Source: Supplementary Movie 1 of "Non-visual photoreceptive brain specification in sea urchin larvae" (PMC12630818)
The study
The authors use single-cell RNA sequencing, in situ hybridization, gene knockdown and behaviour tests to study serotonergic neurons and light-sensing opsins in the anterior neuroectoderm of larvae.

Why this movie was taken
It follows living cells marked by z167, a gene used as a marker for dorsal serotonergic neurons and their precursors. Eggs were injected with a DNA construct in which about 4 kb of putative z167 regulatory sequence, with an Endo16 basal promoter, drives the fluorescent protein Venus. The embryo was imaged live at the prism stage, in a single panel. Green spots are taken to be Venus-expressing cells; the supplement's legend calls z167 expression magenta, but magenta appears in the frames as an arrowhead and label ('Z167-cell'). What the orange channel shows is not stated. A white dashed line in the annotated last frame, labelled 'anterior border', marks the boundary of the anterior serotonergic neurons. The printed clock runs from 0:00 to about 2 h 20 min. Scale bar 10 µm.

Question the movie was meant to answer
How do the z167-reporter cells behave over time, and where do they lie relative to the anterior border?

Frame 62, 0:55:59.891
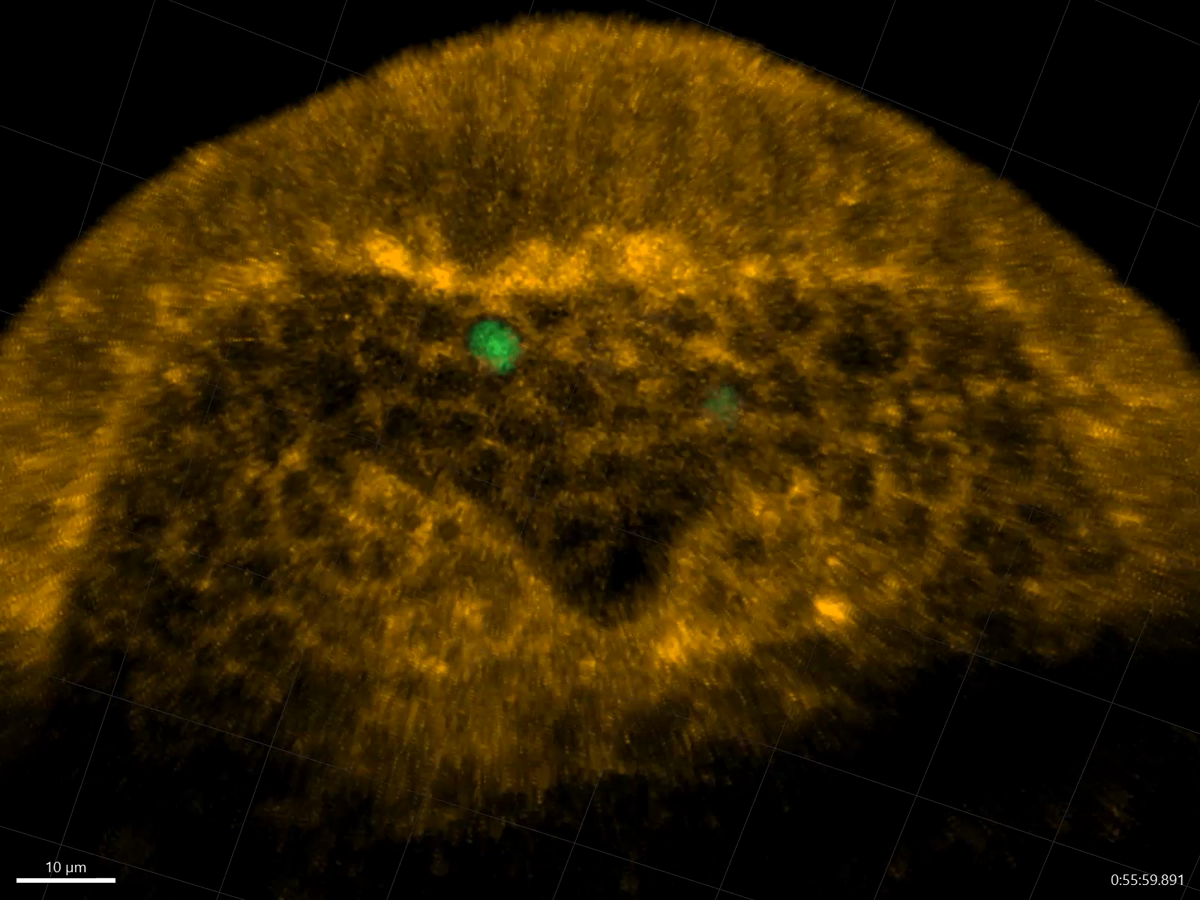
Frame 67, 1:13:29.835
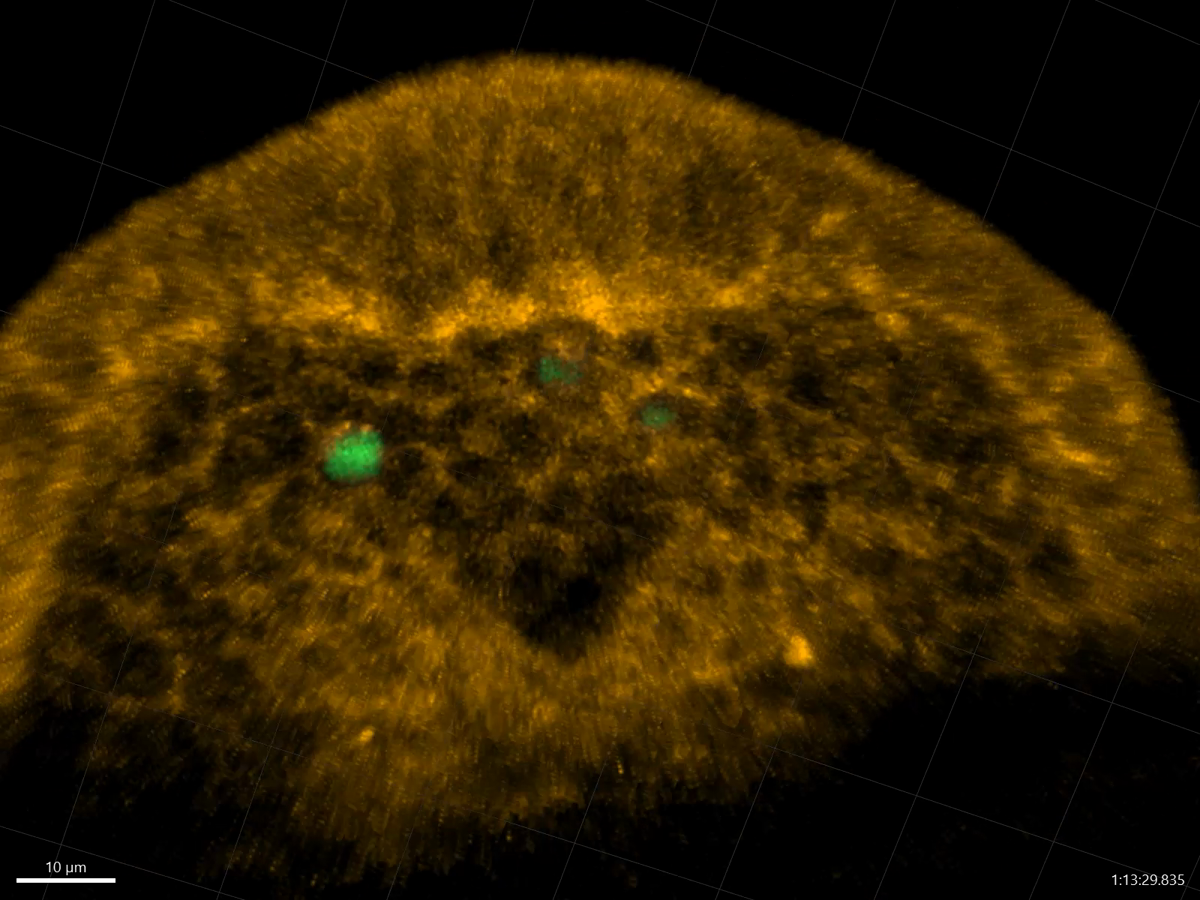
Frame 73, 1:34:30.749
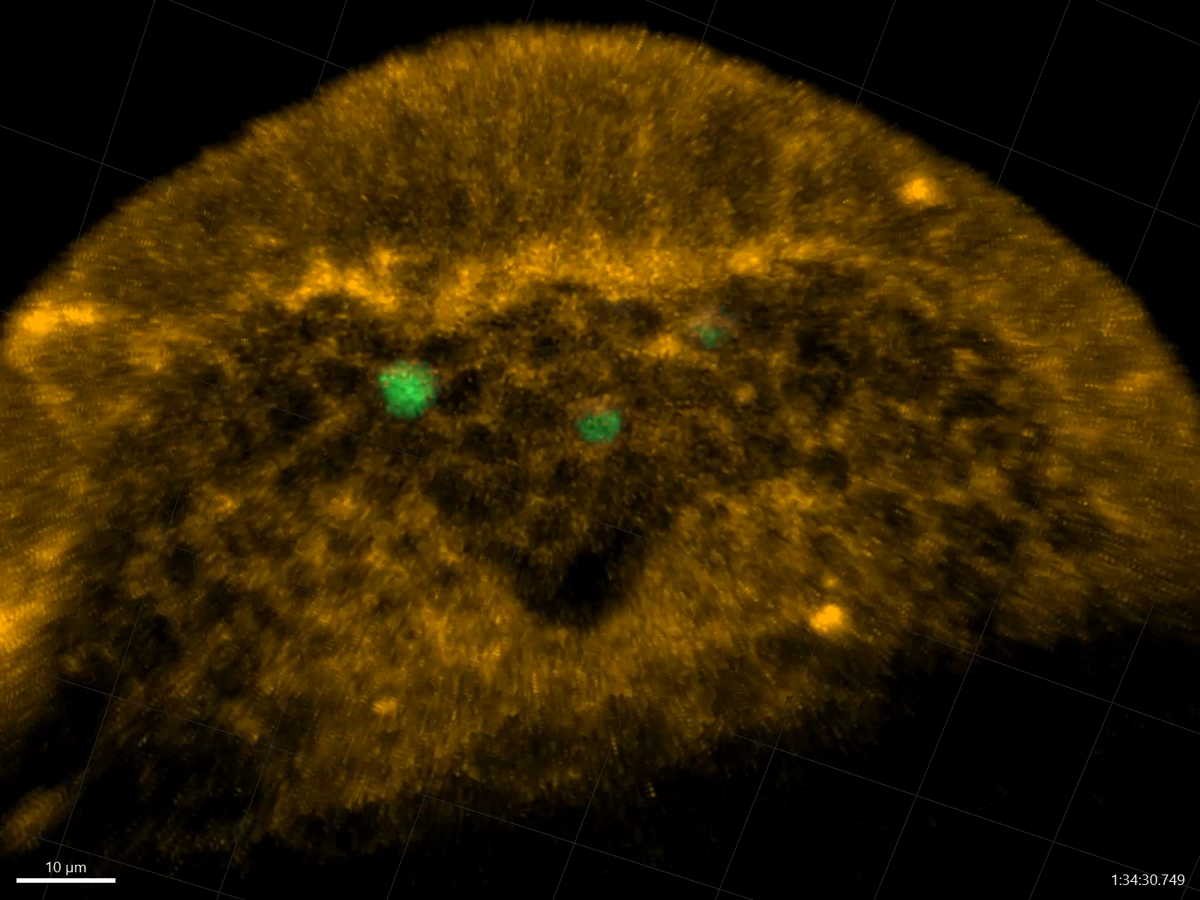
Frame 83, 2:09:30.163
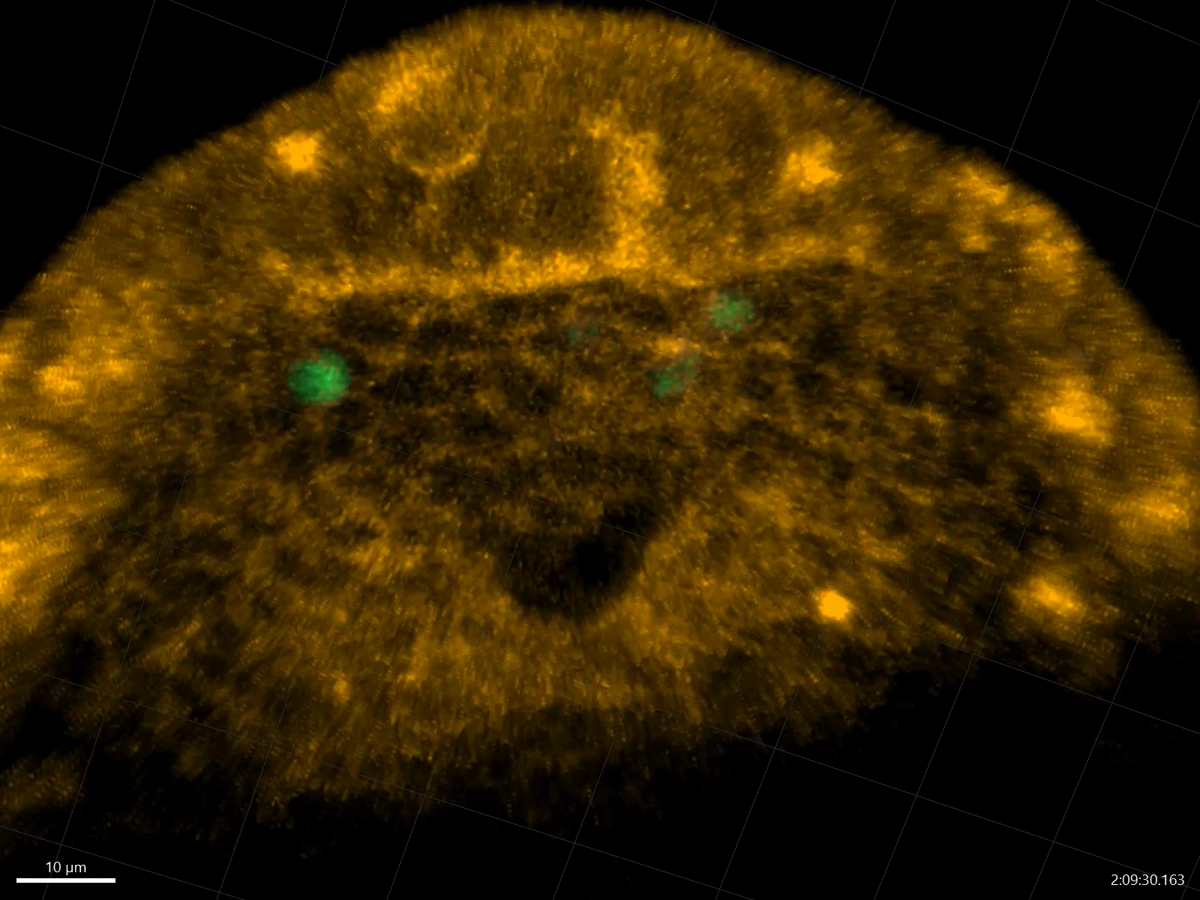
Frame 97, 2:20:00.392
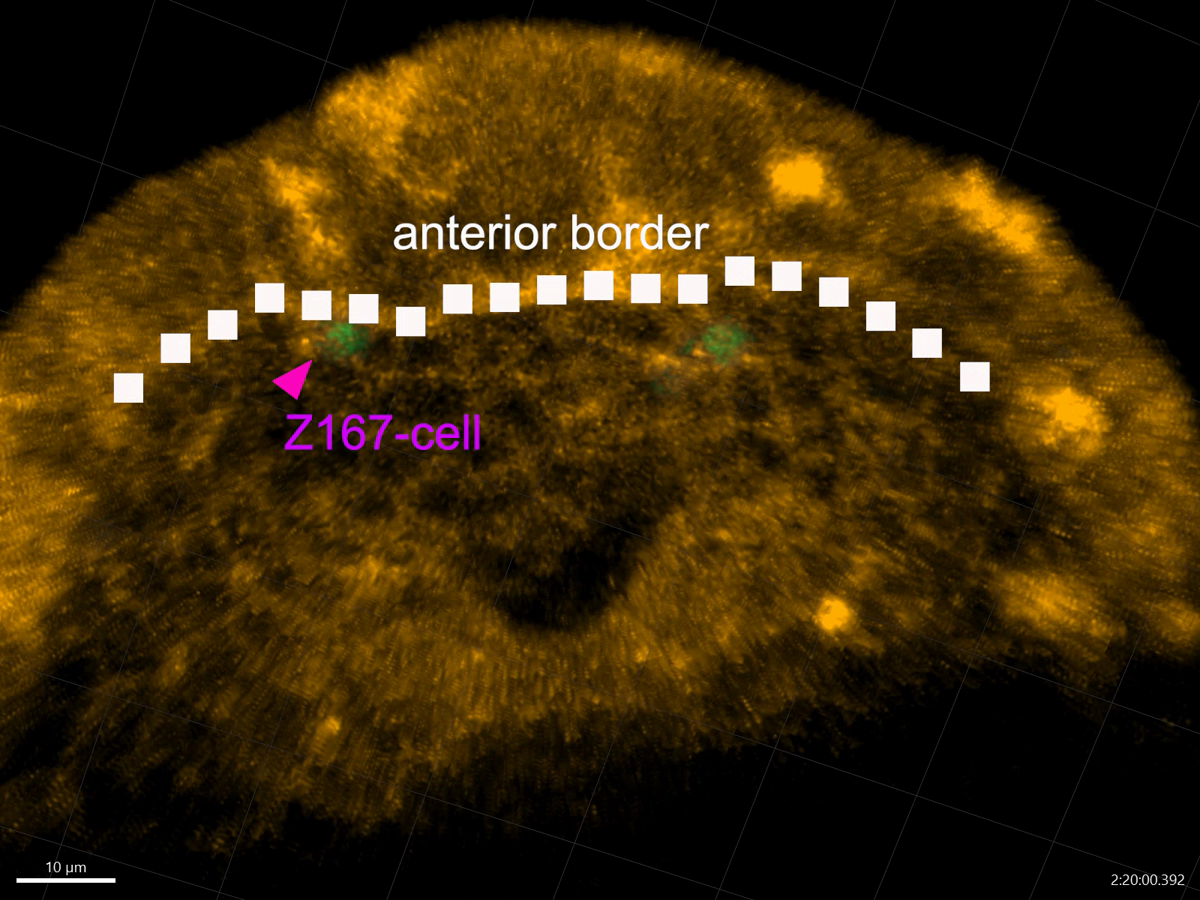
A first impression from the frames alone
One columnar cell becomes strongly counterstained from its outer end inward, as if material or a cell body moves basally. The epithelium shows a compact strong patch near its outer surface at 1:41. The patch enlarges by 1:48, becomes a column reaching the border band by 1:59-2:09, and is strongest at the basal end by 2:20. It keeps nearly the same mediolateral place while its strongest part moves roughly 10 µm inward in about 40 min. Scattered stain uptake need not have this direction. Inference: a cell may be ingressing or delaminating from the neuroectoderm, dying and being cleared basally, or filling with dye after apical damage. A pigment cell moving within the epithelium is another option. The notes record the brightening but not its apical-to-basal order as a possible cell exit.

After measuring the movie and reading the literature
Bright body stretches inward; no exit is seen
Late in this sea urchin movie a bright body appears midway through the thick front tissue and within about 40 minutes shifts towards its inner side, but it is never seen to leave and similar bodies light up across the embryo at the same time, so it may be a roaming immune-type cell or a damaged cell rather than a cell leaving the tissue.

What cannot be done comes first: no marker, dye-exclusion test, z-stack or control movie exists, so the identity of the bright cell is untested.

Something real happens. At 1:41 a compact, very bright body appears right of the midline in the thick anterior epithelium. It grows, turns from blob to column within one 3.5-minute interval, and by 2:20, the last distinct image, most of its signal lies near the bright inner band. Its sideways position holds at 5.1-6.9 µm from the apex, while its centre of brightness falls from about 14 to 5-6 µm above the band at all five thresholds tried. Neighbouring control columns show no such shift.

Two corrections are needed. The body begins about 12 µm below the outline, not at the outer surface. And the movement is uneven: the brightest level jumps back outward at frames 80-82 before going inward. Whether the outer end leaves depends on the threshold. The bright bulk withdraws by 5-9 µm; a dim tail remains. No exit across the band is seen.

It is not alone. Bright area in the embryo rises about threefold or more in the last 40 minutes while the tissue median is flat. Of three mid-depth bodies in the dome, two extend inward, one reaches the band, none leaves; the right one does not shift at all. Another curls round a dark profile about 10 µm wide.

Three explanations remain open. Pigmented immune cells are known to insert between ectodermal cells at about this age, spread, and push processes outward and inward (PMC4996649); branching, wrapping and a withdrawing bulk favour this. Against it, no arrival is seen, inserted cells are described as nearly stationary, and the apical plate is not their documented place. Cells damaged by imaging could brighten in place; scattered late onsets and a total signal that rises until frame 83 favour this, and phototoxicity is a stated risk, but it explains the inward shift less well. Ingression of ectodermal cells is inferred from fixed tissue in this species (PMC3892164); the inward bulk fits, the missing exit and the simultaneous bodies elsewhere do not.

The orange label is not stated in the Methods or Reporting Summary. The text, legends and review passages read do not mention these bodies; the Supplementary Fig. 6d image could not be opened. The result is a real, probably ordinary event or imaging damage in one embryo.

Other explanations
1. Epithelial cells damaged by imaging and filling with stain, about 33%. For: scattered onsets after about 70 min, in-place brightening to saturation, rising integrated signal to frame 83, right body static; phototoxicity is a stated main risk in live echinoderm imaging (PMC9521734). Against: bulk shift with withdrawal of the bright outer end, changing branched shapes; no tissue-wide stain change (median flat; honeycomb contrast 0.25 to 0.22). Stain and light dose are not stated.
2. An ectodermal or neural cell ingressing, about 15%, raised after a check. For: bulk moves inward with a thinning outer tail, widening at the base; ectodermal GAD cells elongate and are inferred to ingress in this species up to prism (PMC3892164); the source paper reports delaminated dorsal neurons. Against: 0 of 3 bodies seen to exit, the movie ends too soon, no green on the body, similar bodies appear on the flanks at once.
3. Depth change in a 3D rendering, or different cells brightening in turn, about 12%. For: projected volume, no z data, backward jumps of the brightest level at frames 80-82. Against: constant side position and quiet control columns.

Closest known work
Nearest: PMC4996649 (opened; videos not viewed). Live pigmented immunocytes of S. purpuratus insert into ectoderm within a 30 min sequence, spread over 90 min from 48 h, and extend processes outward and inward. Same: age, time scale, processes across ectoderm. Differs: cells identified by marker or pigment; dorsal and ciliary-band ectoderm. What would be left as new is only such behaviour in the apical plate of H. pulcherrimus, which this movie cannot establish.
PMC3892164 (opened): ectodermal GAD cells of H. pulcherrimus elongate apicobasally and are inferred to ingress up to prism; fixed tissue.
PMC5457136 (opened): larval pigment cells change from stellate to round and migrate on bacterial exposure, over up to 24 h.
PMC6981155 (opened): adult red spherule cells autofluoresce in an orange channel; it cites larval pigment-cell fluorescence.
PMC9521734 (opened): membrane dyes are internalised over about 3 h; phototoxicity.
PMC12630818 (source, opened): neuron delamination, Fig. 4.

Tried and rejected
Withdrawn: my statement that the outer end stays put; it holds only at thresholds 30 and 45 and fails at 60, 80 and 100. Withdrawn: calling the integrated signal constant; it varies 350-553 over frames 79-86. Not used: a broad-background blob detector that missed the columns and most bodies, and counts from a second peak finder that also picks up band fragments. Discarded: right-body depth at frame 86 in a check, where the band estimate failed; redone with a band row set by eye in a check. Rejected: splices or repeats within 46-86; a global display change (median flat); a separate spectral channel (red/green ratio 0.64-0.67 as in other tissue); whole-tissue contrast loss. Nine literature searches made.

